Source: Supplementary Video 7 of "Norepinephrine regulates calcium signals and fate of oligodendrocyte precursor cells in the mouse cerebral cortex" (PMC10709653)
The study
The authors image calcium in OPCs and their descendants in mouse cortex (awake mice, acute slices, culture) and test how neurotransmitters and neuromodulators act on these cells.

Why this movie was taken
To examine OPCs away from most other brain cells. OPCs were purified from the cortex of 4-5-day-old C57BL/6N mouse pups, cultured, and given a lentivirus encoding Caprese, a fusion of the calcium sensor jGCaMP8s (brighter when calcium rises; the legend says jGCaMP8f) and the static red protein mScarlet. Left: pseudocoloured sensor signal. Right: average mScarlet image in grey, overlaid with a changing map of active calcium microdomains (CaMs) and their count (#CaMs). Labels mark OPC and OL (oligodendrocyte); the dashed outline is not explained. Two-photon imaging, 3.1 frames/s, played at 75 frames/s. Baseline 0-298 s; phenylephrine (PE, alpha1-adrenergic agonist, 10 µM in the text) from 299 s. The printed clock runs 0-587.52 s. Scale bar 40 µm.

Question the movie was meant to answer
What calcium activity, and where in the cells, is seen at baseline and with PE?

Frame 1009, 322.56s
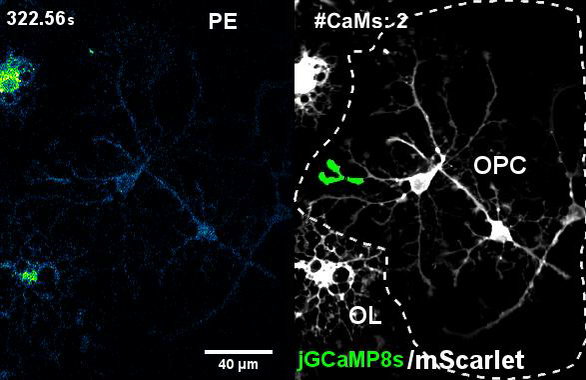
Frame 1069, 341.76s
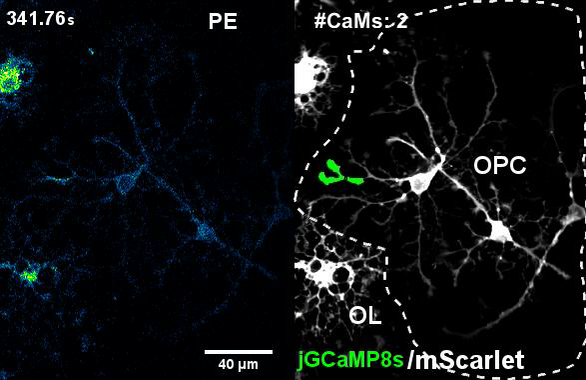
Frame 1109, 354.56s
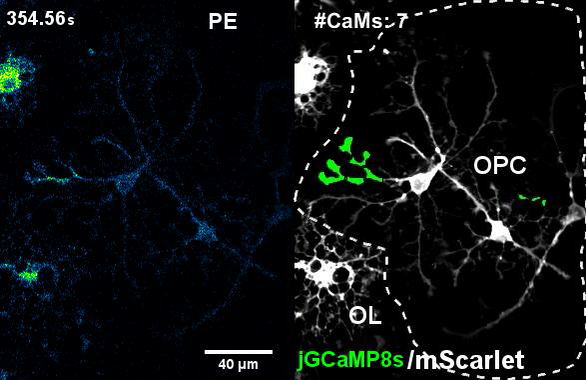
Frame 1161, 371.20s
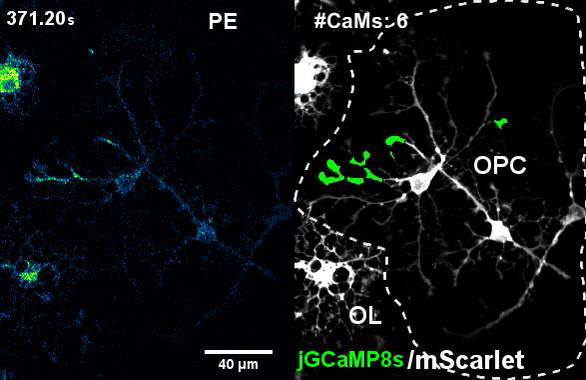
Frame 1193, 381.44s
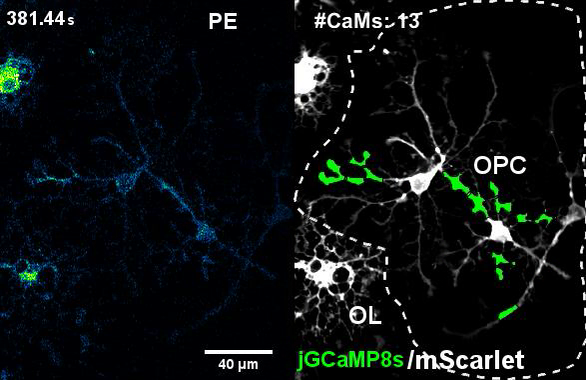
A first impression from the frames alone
The dominant PE trigger site is a mid-branch patch that was silent for about 300 s of baseline. Seen: this patch is never counted at baseline, yet it fires first at 318.72 s (three- to fourfold) and leads again at 341.76 s. It seeds spread both ways to the fork and branch point at about 346-352 s, and it fades last, at about 436 s. The second OPC also starts mid-branch, about 25 µm from its soma. Known: IP3-driven waves often start repeatedly at fixed sites with high receptor or store excitability. Inference: OPC processes may hold specialised Gq trigger zones (alpha1 receptors, IP3 receptors, ER-plasma membrane contacts) that differ from the sites of spontaneous activity and are not simply the thinnest tips.

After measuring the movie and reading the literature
One branch spot leads; drug timing is disputed
In one cultured brain precursor cell, a 10-micrometre stretch of one branch starts most bursts of the calcium response to an adrenaline-like drug and stops last, but the paper's own figure places its first flash about 18 seconds before the drug, so what set off that first flash is unresolved.

The deciding tests, repeat PE on the same cell and full-rate onset order, cannot be run here. Everything below is one branch, one cell, one drug application.

On the left-pointing branch of the upper OPC, about 40 µm from the soma, a roughly 10 µm stretch flashes at 318.7-325 s while soma and equally bright tip stay flat. It gave no clear event in 294 s of baseline. Of six sharp upstrokes it leads five (318.7, 341.8, 345.6, 417.3, 428.8 s); at 404.5 s the whole branch rises in one sample. The lead at 341.8 s rests on amplitude, because the map marks patch and fork together. Activity spreads from the patch both ways, does not invade the soma, and ends at the patch. The second cell's claimed mid-branch start is not distinguishable from noise.

Whether the first flash was caused by PE is unresolved. Supplementary Fig. 7f plots these cells, and its drug arrowhead stands at about 337 s on the movie clock, some 18 s after the flash and 5 s before the main response. The movie's label changes at 294.4 s, where the second 920-frame recording should begin. The CNO movie also responds near its figure arrowhead rather than its label, and the event rate between 294 and 337 s is baseline-like: three events against 2.2 expected. Yet the flash is not baseline-like in size: z 18.2, against at most 6.0 for 15 baseline events, and within the drug range. The patch is also silent at all other drug-free times. A small early dose of PE therefore stays as likely as a spontaneous flash.

The proposed separation of drug trigger zones from spontaneous sites is not supported. Only 9 of 39 mapped microdomains fired at baseline against 37 later, so a leader silent at baseline is expected about three times in four.

Neither of two other movies shows a single recurrent mid-branch leader, though repeated leadership was not tested there branch by branch. Fixed release sites that start waves are known (PMC5702060), and by title a 1997 paper describes specialised release sites in oligodendrocyte processes (unopened). What is seen is a fixed focus; receptor clustering, IP3 receptors and ER contacts are untested. A practical point remains: movie labels and figure arrowheads disagree by about 40 s here (and about 60 s for CNO), so latencies should not be read from the movie label alone.

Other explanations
1. First flash is early PE at the most sensitive site (about 45%). For: movie label and legend date PE from 294-299 s; z 18.2 exceeds all 15 baseline events; same site then dominates. Against: figure arrowhead about 18 s later; event rate 294-337 s is baseline-like; about 15 s of quiet before the main response.
2. Gq trigger zone distinct from spontaneous sites (about 15%, overlaps 1). For: no baseline event. Against: of 39 mapped CaMs only 9 fire at baseline and 37 in the second recording, 7 shared, so a leader silent at baseline is expected about three times in four.
3. Display or brightness artefact (below 5%). For: compressed pseudocolour near the noise floor. Against: five consecutive frames at z 8-16, no drift, tip equally bright and silent.
4. Geometry: a thin process gives larger fractional changes. Against: similar resting brightness at the fork and tip, which lag. Partial contribution possible.
5. No true repeated leader; undersampling at 1.28 s hides order (about 15%). For: 404.5 s is unresolved and 341.8 s rests on amplitude. Against: at 318.7, 417.3 and 428.8 s the tip and branch point are near rest relative to the patch.

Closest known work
Nearest opened: PMC5702060 (Keebler & Taylor 2017). Same: IP3-evoked release recurs at fixed sites that can start global signals. Differs: HEK cells, puffs at many sites; it finds no evidence that receptors deliver IP3 selectively to particular sites. Left as new: only an example in one OPC branch under an alpha1 agonist.
PMC10709653 (opened, source): plots the event without comment.
PMC5968115 (opened): cites Haak 2001 that OPC IP3R2 and RyR3 make local puffs and sparks and only IP3R2 starts waves; no PE, no mapped leader in passages read.
Not opened: Simpson et al. 1997 J Biol Chem, title only: 'High density distribution of endoplasmic reticulum proteins and mitochondria at specialized Ca2+ release sites in oligodendrocyte processes', closest in lineage and idea. PMC9007940 (abstract only): Gq agonists cause oscillatory release in human OPCs. PMC8302619 (abstract only): KRAP licenses immobile IP3 receptor clusters.

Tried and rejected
Drift or splice step: none. Tip or soma precursor: none at 1.28 s sampling; the patch itself flickers at z 2-3 at 313.6-316 s. Second-cell start: too weak. My first reading that the early flash is simply an ordinary spontaneous event: weakened, because z 18.2 exceeds every baseline event. Limit of the CaM count: my masks give 39 CaMs (9 baseline, 37 second recording), the figure lists 9 and 43, so some neighbours are merged or missed; 14 of 15 marked baseline events stay at or below z 5 in displayed pixels, so the display is less sensitive than the authors' data. Searches for OPC initiation sites and alpha1 calcium found no closer open paper. Not possible: full-rate order, raw intensity, moving mScarlet control, repeat PE, receptor staining.

